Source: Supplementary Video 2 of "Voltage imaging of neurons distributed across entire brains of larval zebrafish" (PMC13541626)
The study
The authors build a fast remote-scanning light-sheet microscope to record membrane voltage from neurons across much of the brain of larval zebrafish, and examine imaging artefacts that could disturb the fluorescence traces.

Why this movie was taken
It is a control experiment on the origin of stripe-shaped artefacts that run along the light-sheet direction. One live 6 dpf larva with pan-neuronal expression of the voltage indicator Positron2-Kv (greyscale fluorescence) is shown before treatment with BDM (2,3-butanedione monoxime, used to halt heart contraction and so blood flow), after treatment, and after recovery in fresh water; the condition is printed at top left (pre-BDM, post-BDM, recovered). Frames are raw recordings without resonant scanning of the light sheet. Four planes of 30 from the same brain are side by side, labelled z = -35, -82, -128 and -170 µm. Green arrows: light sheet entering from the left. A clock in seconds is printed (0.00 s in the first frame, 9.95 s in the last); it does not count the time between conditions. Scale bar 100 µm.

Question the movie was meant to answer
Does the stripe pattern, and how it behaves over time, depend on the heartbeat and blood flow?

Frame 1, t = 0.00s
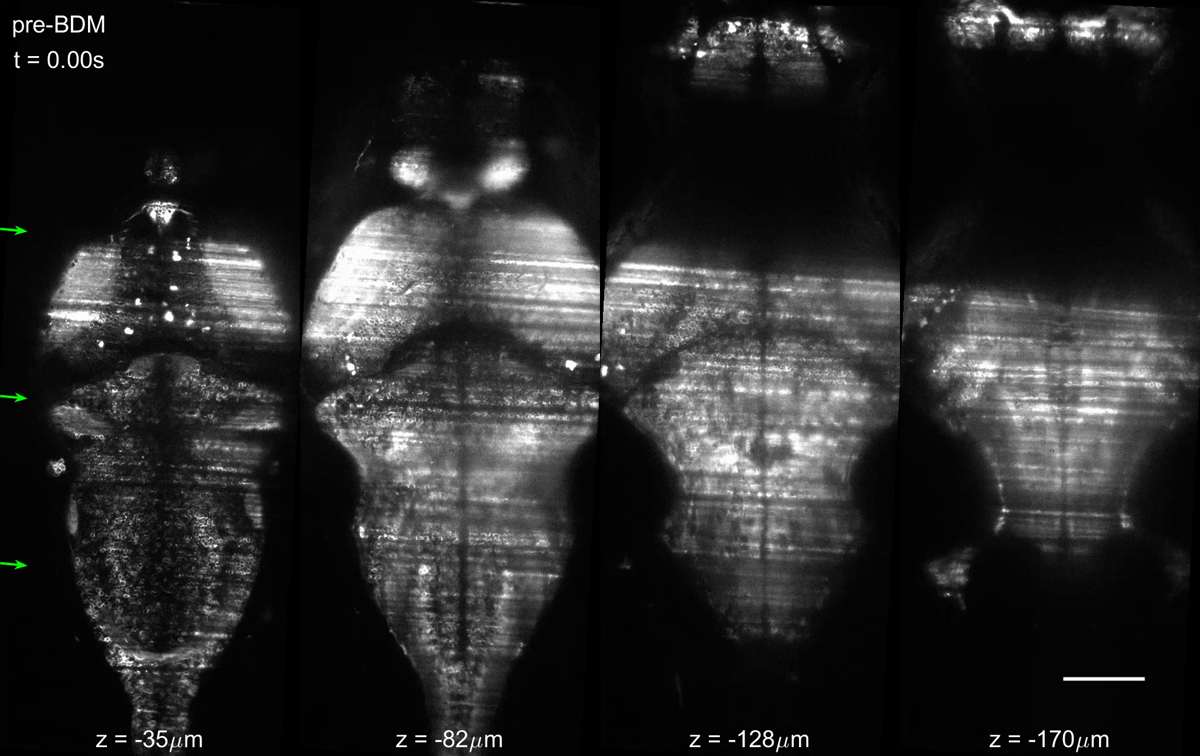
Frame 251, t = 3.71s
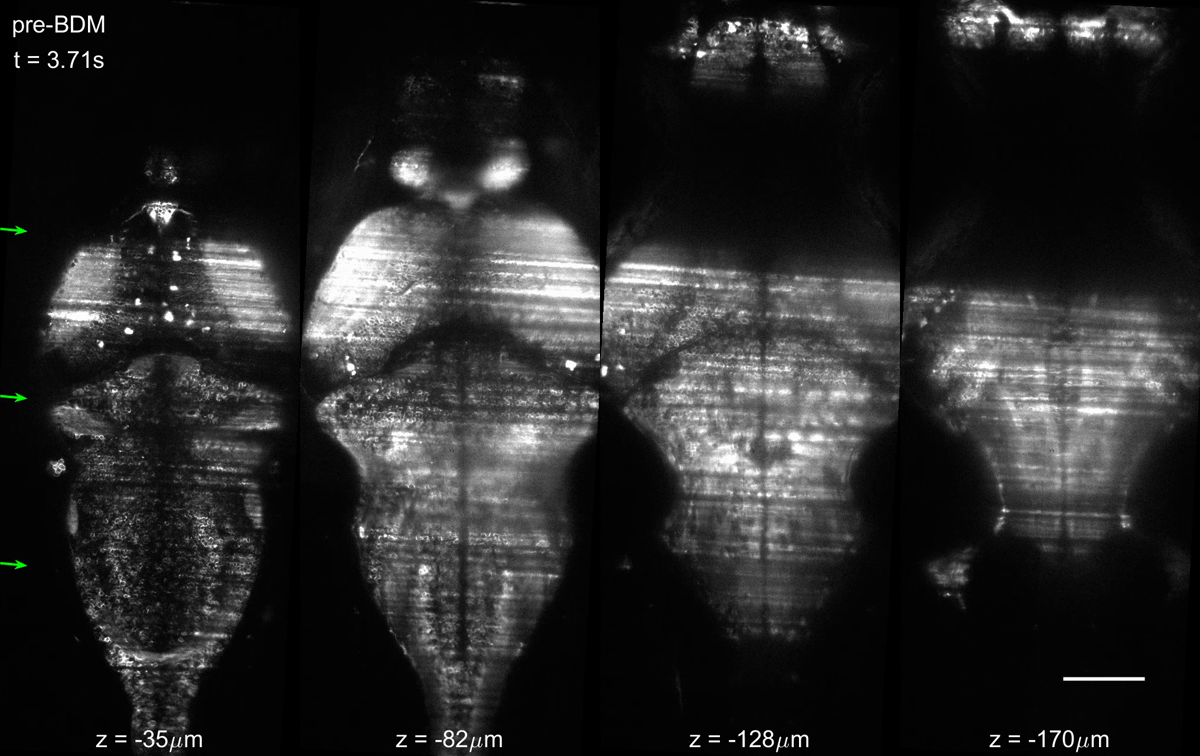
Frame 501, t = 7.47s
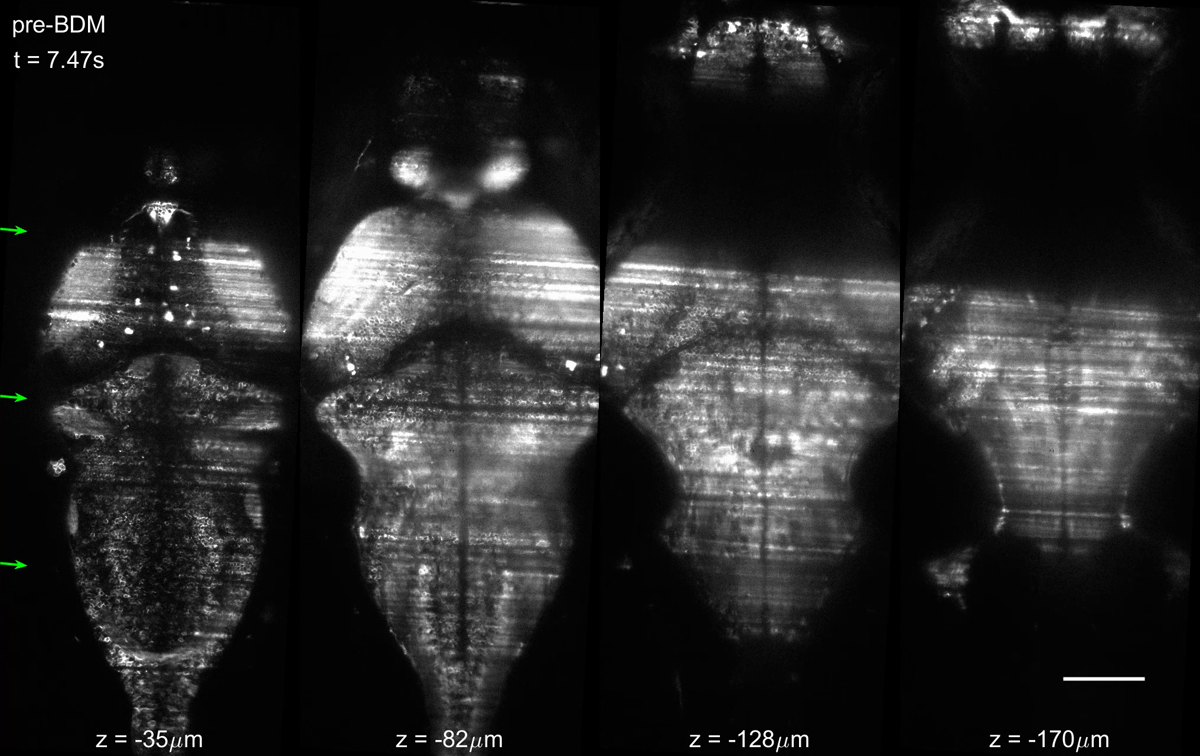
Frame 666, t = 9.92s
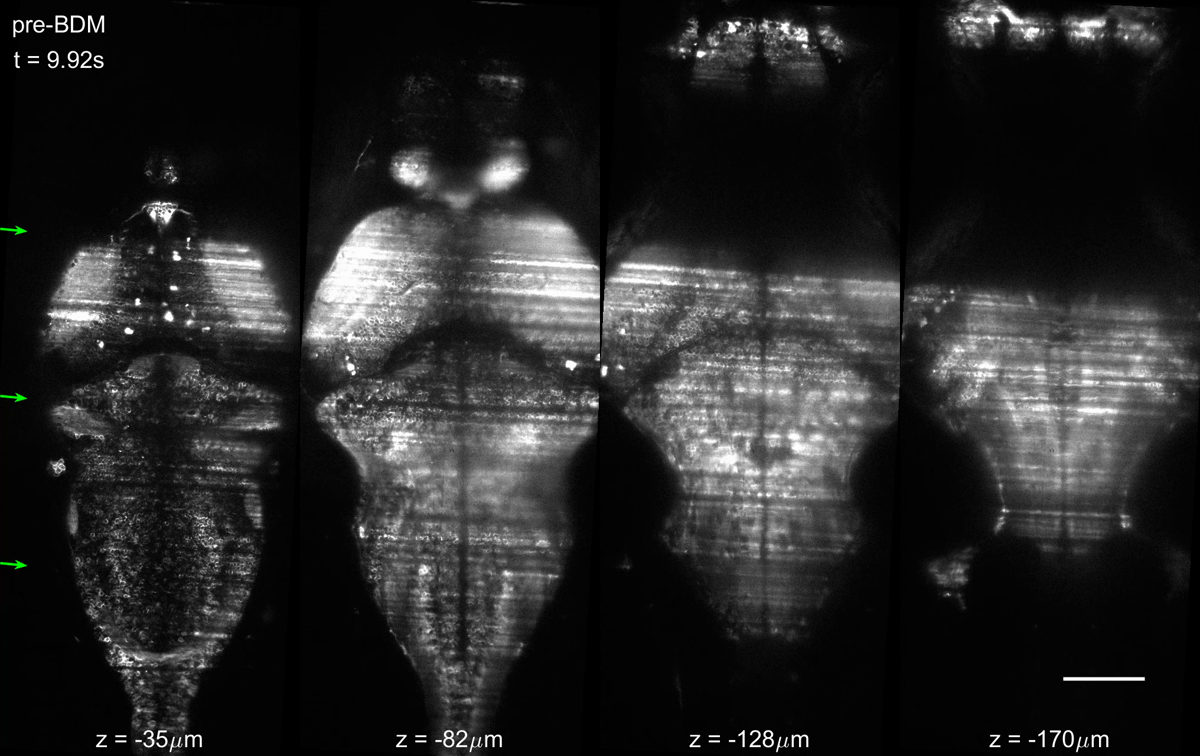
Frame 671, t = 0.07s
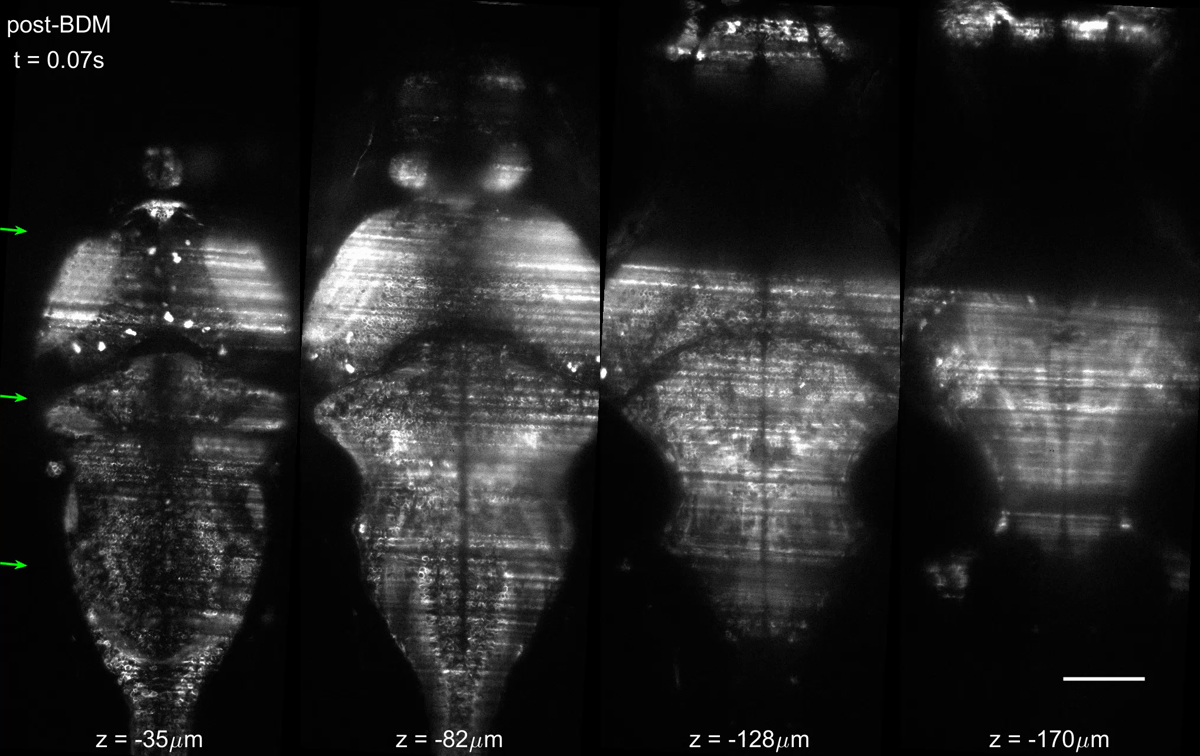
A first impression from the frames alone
A capillary-sized gap that launches a flickering band fades under BDM and reappears after recovery. Seen: the short oblique gap is distinct before BDM, hard to find under BDM, and distinct again throughout the recovered recording. Measured in the notes: after recovery, light varies by about 2% just before the gap and about 11% just beyond it, so the disturbance arises inside the brain. Inference: the gap is an unlabelled vessel whose lumen narrows without pressure and refills with flow. If so, the shadow of a vessel in a pan-neuronal recording reports its perfusion without a label, and the bands downstream act as a simple passing-cell detector. The somata around the gap match well between BDM and recovered frames, which weakens a depth shift but does not exclude it.

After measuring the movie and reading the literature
A brain vessel gap dims when blood stops
In one fish larva's brain, a single thin dark slit that looks like a small blood vessel casts flickering shadows only while the heart beats; with the heart stopped the slit grows fainter but does not vanish, and the recordings cannot tell whether the vessel narrowed or the tissue shifted slightly out of the imaged plane.

The tests that would decide this claim cannot be run here: neighbouring planes under BDM, an endothelial label in this fish, and full-rate blood-cell passages. What follows concerns one slit in one fish.

The lit-side tectum at z=-82 um contains a dark oblique slit, about one capillary wide, among labelled somata. Light reaching it is steady and light beyond it flickers. In the recovered recording temporal variation climbs from 1-2% just upstream to 10-16% just beyond. Before BDM the profile is similar; under BDM it stays near the noise. The disturbance therefore starts inside the brain, at the slit, and depends on the heart. That makes a perfused vessel very likely, although none is labelled.

This part is already the authors' result. Their notes say some moving stripes originate within the brain; their flicker map of this plane shows these bands vanishing and returning; and another fish shows stripes starting near labelled vessels. An earlier study described the same flicker and suggested it might report local flow.

The slit itself does fade. Contrast is 0.43 before, 0.27 under BDM and 0.37 after, without overlap and without drift inside any recording. Of 305 comparable dark lines, 2% faded more; of 49 strong ones, one did. But it does not vanish: the upper end stays dark and a broken remnant follows its course.

Why it fades is open. The tissue in view differs between recordings: pre and post are least alike and recovered lies between, in 5 of 5 windows round the slit and by median in 4 of 4 planes. The sheet is about as thick as the slit is wide, so a shift of a few micrometres could dim an oblique vessel. Against this, the slit changes between the two best-matched recordings. Wall movement does not settle it: neighbouring cells approach by 0.25 px under BDM and separate by 0.5-1.25 px measured in reverse, both close to what random places give. Complete closure is disfavoured; partial narrowing is not. I put 45% on displacement and 40% on narrowing.

Narrowing would be plausible, since BDM increases vessel collapse in younger zebrafish midbrain over hours. A fast, reversible form is the only part that would be new, and it is unproven. The detector idea is untested: no single passage was identified. The authors could settle the main question by looking one or two planes above and below in their existing BDM stack; an unchanged slit there would end the claim.

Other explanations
A. Partial lumen narrowing without pressure, then refilling: about 40%. For: reversible; bottom 2% of dark lines; remnant thinner (3.0-3.5 to 2.0 px) and broken. BDM is published to increase midbrain vessel collapse. Wall-movement test, inconclusive: flanks approach by 0.25 px rec-to-post in 4 of 4 windows, and separate by 0.5-1.25 px post-to-rec in 4 of 4; the sign favours slight narrowing, but random sites give -1 to +1 px (95%), so it is not significant. Pre-to-rec also reads -0.5 to -1.0 px with no arrest between those states, and pre-to-post matching is too poor to use (-1.5 to +3.75 px, NCC down to 0.31). Synthetic closures of 2-3 px read -1.67 and -2.67 px, so full closure is disfavoured in rec-to-post; the synthetic matching was cleaner than the data.
B. Changed static stripes or illumination: about 10%. Bands and a bright rim differ between recordings, but the slit lies at about 43 degrees to the stripes.
C. Loss of time-averaged blood-cell shadow: about 4%. Slit interior CV is only about 2%.
D. Decoding or clipping: about 1%.
E. The 'passing-cell detector': not shown. Zero passages were identified; slit brightness and downstream rows correlate weakly (|r| up to 0.31); adjacent downstream rows anticorrelate at zero lag (-0.24 to -0.80), fitting deflected light.

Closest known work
PMC13541626 (source; passages and review figures opened): same bands, interior origin, BDM reversal, vessel co-localisation. Left over: the slit's fading.
PMC3419171 (opened, passages; nearest for narrowing): BDM or other heart suppression raises vessel collapse in zebrafish midbrain at about 2 dpf, over hours, with labelled endothelium. Differs in age and time scale; no re-opening in the passages read.
PMC6158350 (opened, passages; nearest for perfusion read-out): blood-cell flicker in larval zebrafish light-sheet imaging, SD maps that show vessels, and the suggestion that ICA may extract information on local blood flow. No heart arrest or lumen change in the passages read.
PMC4401649 (search abstract only, not opened): lumen collapse during pruning in another bed.
What would be new, if true: rapid, reversible partial narrowing at 6 dpf; it is unproven.

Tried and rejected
A rectangular-window rank test found nothing unusual at the slit (post-rec 0.01, 41% of windows higher); it averaged the filled slit with its dimmed rim and was replaced after the fact by an oriented score. The slit-only patch matches almost equally well rec-pre (0.82) and rec-post (0.80), which counts against a dramatic disappearance. My first reading, that the flanks do not converge and so speak against narrowing, was withdrawn: in both directions the sign favours slight narrowing, within the null. Other launch sites gave no clear slit (one of six panels was misplaced outside the brain). Dominant frequencies gave no single heartbeat peak at this sampling. Saturation as the cause of upstream quiet was rejected. Automatic scale-bar measurement failed.

